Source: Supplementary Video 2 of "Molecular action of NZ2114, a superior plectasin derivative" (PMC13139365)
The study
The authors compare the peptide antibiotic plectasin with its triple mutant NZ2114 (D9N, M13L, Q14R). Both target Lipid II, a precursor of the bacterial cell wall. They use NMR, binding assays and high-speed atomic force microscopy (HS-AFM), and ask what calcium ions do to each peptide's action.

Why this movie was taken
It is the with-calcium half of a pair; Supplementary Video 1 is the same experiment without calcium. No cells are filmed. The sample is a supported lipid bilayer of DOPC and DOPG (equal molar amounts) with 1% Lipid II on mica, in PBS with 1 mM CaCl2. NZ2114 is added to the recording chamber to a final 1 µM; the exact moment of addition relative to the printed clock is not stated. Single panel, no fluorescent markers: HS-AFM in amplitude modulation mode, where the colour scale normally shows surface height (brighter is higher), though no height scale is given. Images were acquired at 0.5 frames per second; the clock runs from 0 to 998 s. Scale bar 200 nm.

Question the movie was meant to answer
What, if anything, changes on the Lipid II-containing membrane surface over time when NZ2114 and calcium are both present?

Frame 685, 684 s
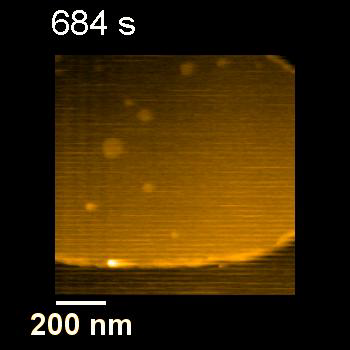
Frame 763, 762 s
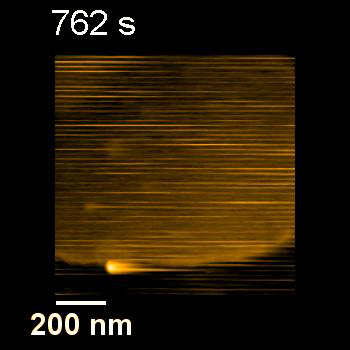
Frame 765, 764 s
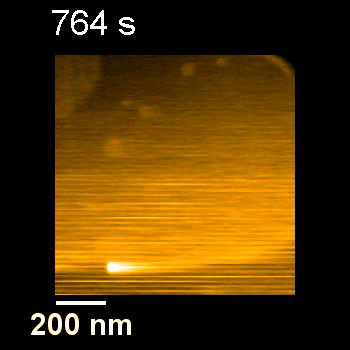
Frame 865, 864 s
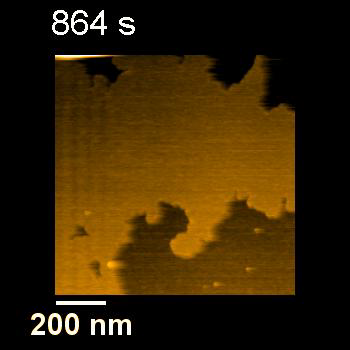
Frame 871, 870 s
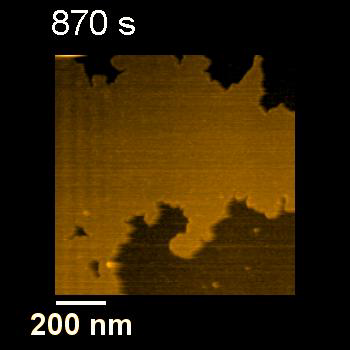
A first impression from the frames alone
Growth comes from the edge and corner while pre-existing patches of similar relief stay inert. Through about 768 s the interior patches, including the one about 80 nm across, do not visibly enlarge while domains advance from the corner and lower edge. By 798 s nearly all patches are indistinguishable from the new surface. If they were the same phase, they should have been ready-made nuclei. One explanation is that they differ in composition and only match in height. A more interesting one (inference) is that conversion requires area contraction or access of peptide to both leaflets. An open edge allows these, whereas a patch enclosed in a mica-supported sheet does not. Growth of plectasin from membrane edges has been described (PMC11222147), but inert patches beside an advancing front need explaining.

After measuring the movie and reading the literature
Old membrane bumps did not seed antibiotic carpet
In one recording, an antibiotic carpet closed inward over a model membrane from the borders of the view while a few small raised patches, present from the start, neither grew nor seeded it; what the patches are made of is unknown.

What could not be tested comes first: the movie gives no composition, stiffness, calibrated height or time of peptide addition, and no second field with early patches is available. Why the patches stay inert is therefore open.

NZ2114 is a peptide that assembles with Lipid II into a sheet on the membrane. In this recording with calcium, a supported bilayer carrying small raised patches changes little for about twelve minutes. Then a slightly higher surface enters at a corner and along the lower edge and closes inward, finishing by 796 s. The first reader lacked the frames between 768 and 796 s; they are in the file. Unconverted bilayer falls from 0.67 to 0.11 um2 between frames 769 and 791. Of ten patches tracked, four could be followed reliably to contact, and none of the four grew over that interval. Earlier, some drifted upward slightly: the largest by about 10% between 150 and 400 s, and one small patch by about half before it was lost.

Are the patches the same stuff as the carpet? Two comparisons disagree. Against the carpet step in the same frame, all four stand higher in 8 of 8 frames, by 7-14 units on a step of about 34, and painted carpet-height discs mostly read lower than the patches. Yet the last, similarly sized hole in the carpet measures 42-44 units by that estimator and 36-37.5 by another, close to the largest patch's 41-47 and 39-45. That is one frame with enlarged contrast, but it removes confidence. A different material remains my best guess (about 0.55, inference), not a demonstration.

The first reader's preferred idea, that conversion needs an open edge or room to contract, is neither supported nor excluded. The sheet retracts as the carpet advances, but goes on for about 24 s after closure. Oligomers form in the interior without calcium, but that is another assembly.

All four reliable patches are level with the carpet by 795-797 s, while one bright spot stays proud. Dissolution, conversion and covering look alike in height alone.

Edge-started inward growth is known for plectasin (PMC11222147). Fig. 2F of the source shows patches and border domains together, uncommented. Lipid microdomains did seed a protein layer elsewhere (PMC8147626). What is left as new is small: in one field, four patches beside an NZ2114 front did not grow.

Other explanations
1) Patches are an early or trapped peptide-Lipid II assembly of similar height that does not grow. About 0.2. For: near-matching height in the hole control, seamless merging, slight early growth of some. Against: present and nearly stable from 0 s; Methods say the patch was located before peptide was added, though the clock at addition is not given.
2) Same phase, but conversion needs an open edge, area contraction or both leaflets (first reader). About 0.15; not excluded. For: no patch grew; sheet pixels in a fixed lower window fall with the front, 14140 (frame 769) to 9488 (797). Against: retraction continues to 7223 (821), about 24 s after closure, so cause and consequence cannot be separated. In Video 1 oligomers form in the interior (spot fraction 0.01 to 0.31), but that is a different, calcium-free assembly.
3) Second-bilayer fragments or vesicle remnants. About 0.1; a full second bilayer should be about 117 units, not 40-50. More plausible for the surviving bright P5.
4) Artefact. Under 0.05 for the absence of growth: the same frames show the carpet growing. Much higher (perhaps 0.3) for the height difference.

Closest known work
Nearest: PMC11222147 (opened in passages). Plectasin oligomers start 'from the membrane edge' and grow inwards into a sheet of about 2 nm (DOPC, Lipid II), and form a dense carpet in DOPC/DOPG with calcium. Same: edge start and inward carpet. Left as new: only that pre-existing raised patches did not grow beside an NZ2114 front, in one field. PMC8147626 (opened in passages): PI-derived lipid microdomains acted as scaffolds for FBP17, whose domain then grew outward; same kind of assay, opposite outcome. PMC12735085 (listing only, a check, not opened): Pep-1 prefers bilayer patch boundaries.

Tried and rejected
Withdrawn from my first version: the flat statement that patches are clearly taller than the carpet and that this settles the puzzle; 'three of the smallest fade' (tracks of P5, P8, P9, P10 were lost or swapped by slow-axis distortion, and P5 is still there). Patch plateaus of '43-50' were too narrow: P4 reads 36-45. Trackers that followed the wrong object were discarded. The sheet-area count of a check was replaced; the 795 mask in a check and the hole values for 789-793 are failed segmentations and not used. The 13-14 unit bump at P1 in frame 789 is not claimed because control rows scatter by 9. A check gave no output.

